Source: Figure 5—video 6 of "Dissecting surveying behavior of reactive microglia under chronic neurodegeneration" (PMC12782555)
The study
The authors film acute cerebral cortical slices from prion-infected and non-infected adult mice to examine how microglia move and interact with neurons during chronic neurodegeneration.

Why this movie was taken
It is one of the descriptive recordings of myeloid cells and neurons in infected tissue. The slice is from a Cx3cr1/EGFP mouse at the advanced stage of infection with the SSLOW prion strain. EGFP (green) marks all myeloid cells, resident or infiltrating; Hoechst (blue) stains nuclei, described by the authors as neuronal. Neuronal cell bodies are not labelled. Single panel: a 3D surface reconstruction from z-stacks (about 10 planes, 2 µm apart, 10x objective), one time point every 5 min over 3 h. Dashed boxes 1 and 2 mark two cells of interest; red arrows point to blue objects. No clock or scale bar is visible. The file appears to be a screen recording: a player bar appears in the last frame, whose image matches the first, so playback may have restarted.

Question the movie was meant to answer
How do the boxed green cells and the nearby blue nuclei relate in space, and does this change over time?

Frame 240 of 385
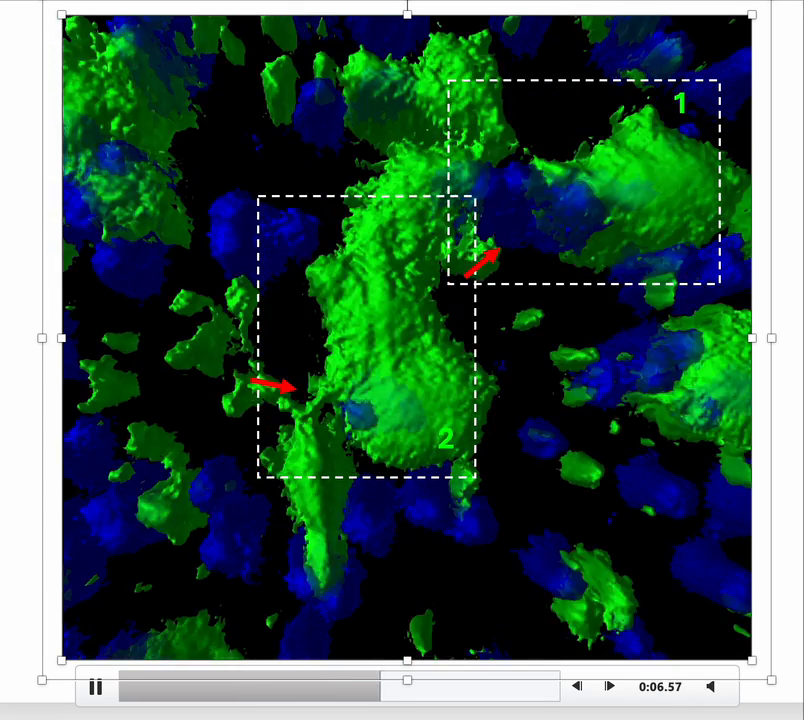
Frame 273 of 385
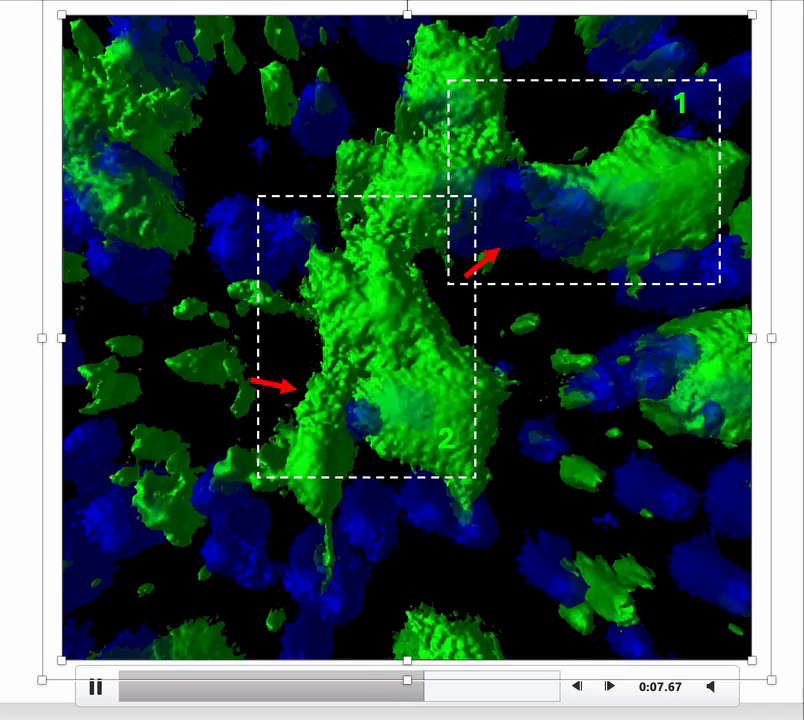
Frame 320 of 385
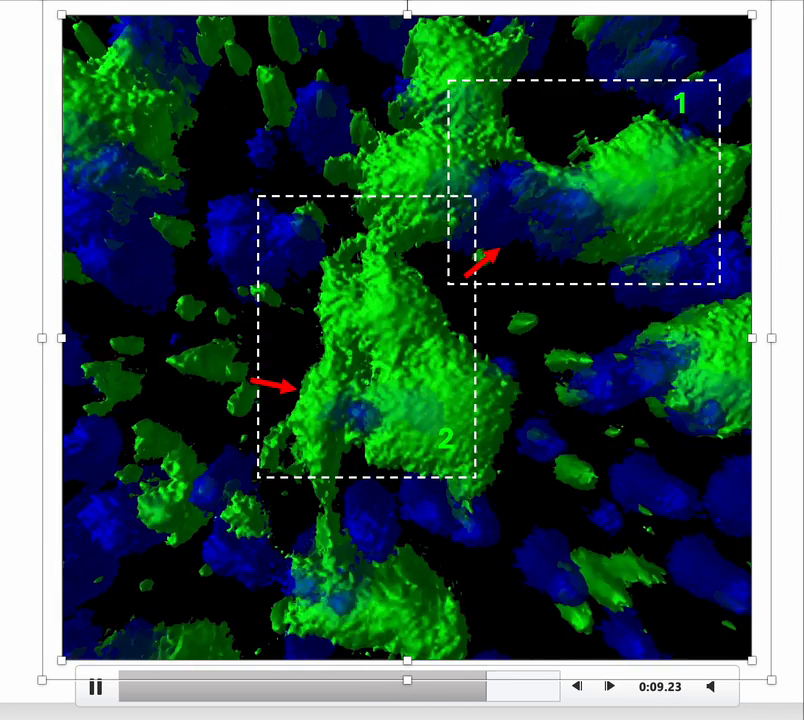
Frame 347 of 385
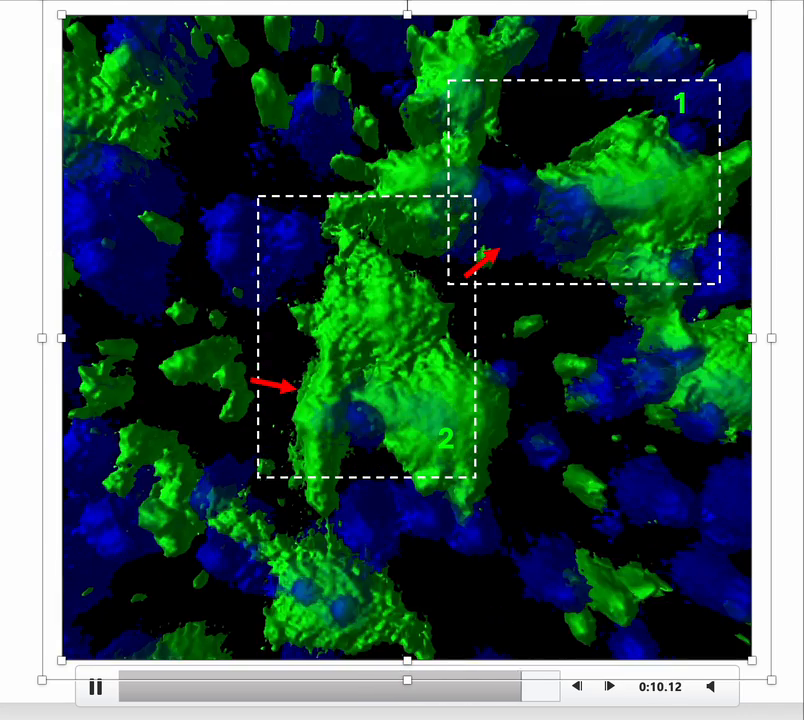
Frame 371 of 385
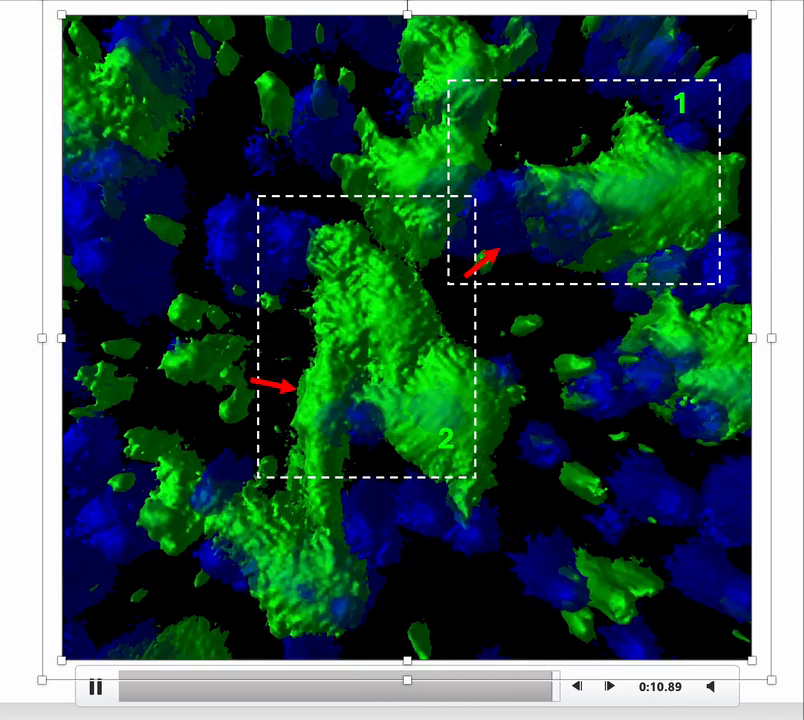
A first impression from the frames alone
Serial occupancy: one myeloid cell vacates nuclei and another covers the same site. The spindle-shaped neighbour draws its body toward cell 2 (240-293) and exposes two nuclei. The third cell spreads over them (304-325) while the nuclei barely move. The same target may be inspected or wrapped by different cells in turn, so a single time point of fixed tissue would miss the exchange. Inference: the nuclei may mark a neuron with a persistent signal, or the newcomer may simply fill vacated space. Nuclear identity and depth are unknown.

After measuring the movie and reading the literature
A second immune cell re-covers the same nuclei
At one spot in one prion-infected mouse brain slice, a green immune cell withdraws most of its body from a small group of nuclei and another green cell then spreads over it, a kind of turn-taking the authors already report for a neuron in another movie.

What cannot be tested comes first. Contact in depth, neuronal identity, and any signal drawing successive cells need raw stacks, markers and separately labelled cells. What follows is one event, at one cluster, in projection.

A spindle-shaped green cell beside cell 2 covers part of a small group of nuclei. Between frames 227 and 284 it draws its body upward. Cover over nucleus A falls from about 0.8-0.9 to zero; nucleus B, already mostly outside bright green, also falls to zero. A third cell enters from the lower edge, touches the cluster with a thin sheet at about 287 and lies across it from about 323. Drift is too small to cause this. The nuclei stay when the first cell leaves and precede the second, so they probably belong to neither (inference).

The first reader's account is too tidy. A thread and fragments remain on 6-9% of the cluster at 273-284, and at 297-300 the first cell's surface reaches back over it. From 310 the two surfaces are joined. 'Vacates' should read 'mostly withdraws, then shares'. There are at least three blue bodies. Elapsed minutes are uncertain because the step count does not fit the caption.

Targeting is undecided. Three of 46 nuclei were scored as re-covered, against 1.74 expected from shifted positions (P = 0.25). Two are lobes of this cluster and the third has no blue object at the point when 'exposed', leaving one valid event. The raw rate, 6.5%, is still above the grid's 3.8%, and the newcomer stays on the cluster, so weak targeting is not excluded. My preference for roaming or space filling is inference.

Apparent repeats in Fig 5-video 1 proved to come from playback restarting. The score missed the authors' known case, so its zero in non-infected tissue says nothing; by eye, sampled control cells remain ramified and in place. One of four movies opened repeats the behaviour: Fig 4-video 7.

That repeat is the paper's own example. Results, Fig 4b and Discussion already report sequential visits by two cells to one neuron and read them as loss of territory. Figs 2 and 3 give mobility, not visits. What remains new is a second, less well resolved instance.

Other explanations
1. Persistent signal attracting successive cells (about 20%). For: thin extension first, prolonged stay, spindle re-extension, nuclear rate nominally above grid. Against: P = 0.25 against shifted positions, one independent event, no marker.
2. Depth overlap without contact (about 20%). For: 10x objective, 2 um steps, one fixed view, translucent surfaces. Against: abrupt, local cover changes at the cluster. Raw stacks needed.
3. Surface-threshold artefact as the whole effect (about 5%). For: cover flickers between 0.70 at 300 and 0.49 at 307, and blue area grows sixfold. Against: coherent loss and regain over many steps while green field area stays at 0.36-0.39.
4. The nuclei are those of the green cells. Unlikely: A and B stay when the spindle body leaves and precede the newcomer. Other non-neuronal nuclei are not excluded.

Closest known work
PMC12782555 (source; opened) is the nearest: same behaviour, tissue and stage, in Fig 4b and Fig 4-video 7. Different here: a cluster rather than one neuron, and a rendered 3D view in which the two cells' cover overlaps. In Fig 4-video 7 the two cells' green also meets at the neuron in frames 120-140, so even overlap is not clearly new. What is left as new: only a second instance.
PMC11601909 (opened by search terms): abstract reports partial envelopment of neurons in prion disease; no passage on live sequential visits found.
PMC13365027 (opened by search terms): same group, mobile microglia in aged mice without increased envelopment; no same-neuron match.
PMC12157537 (not opened): preprint of the source.

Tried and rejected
Repeats in Fig 5-video 1: my first score gave 4 of 46, but the remaining hits come from the playback restart. The pooled 5 of 90 figure in a check is discarded for the same reason. Hit at 170,202 in the main movie: no blue at the point when 'exposed'. Score on flat fluorescence movies: missed the authors' own example, zeros discarded. Nuclear peaks were picked from late frames where blue is not under bright green, so the enrichment test is also biased. Drift as cause: too small. Nuclei as the cells' own: they do not travel with them. Clean vacancy: rejected. Exact time gap: not recoverable.

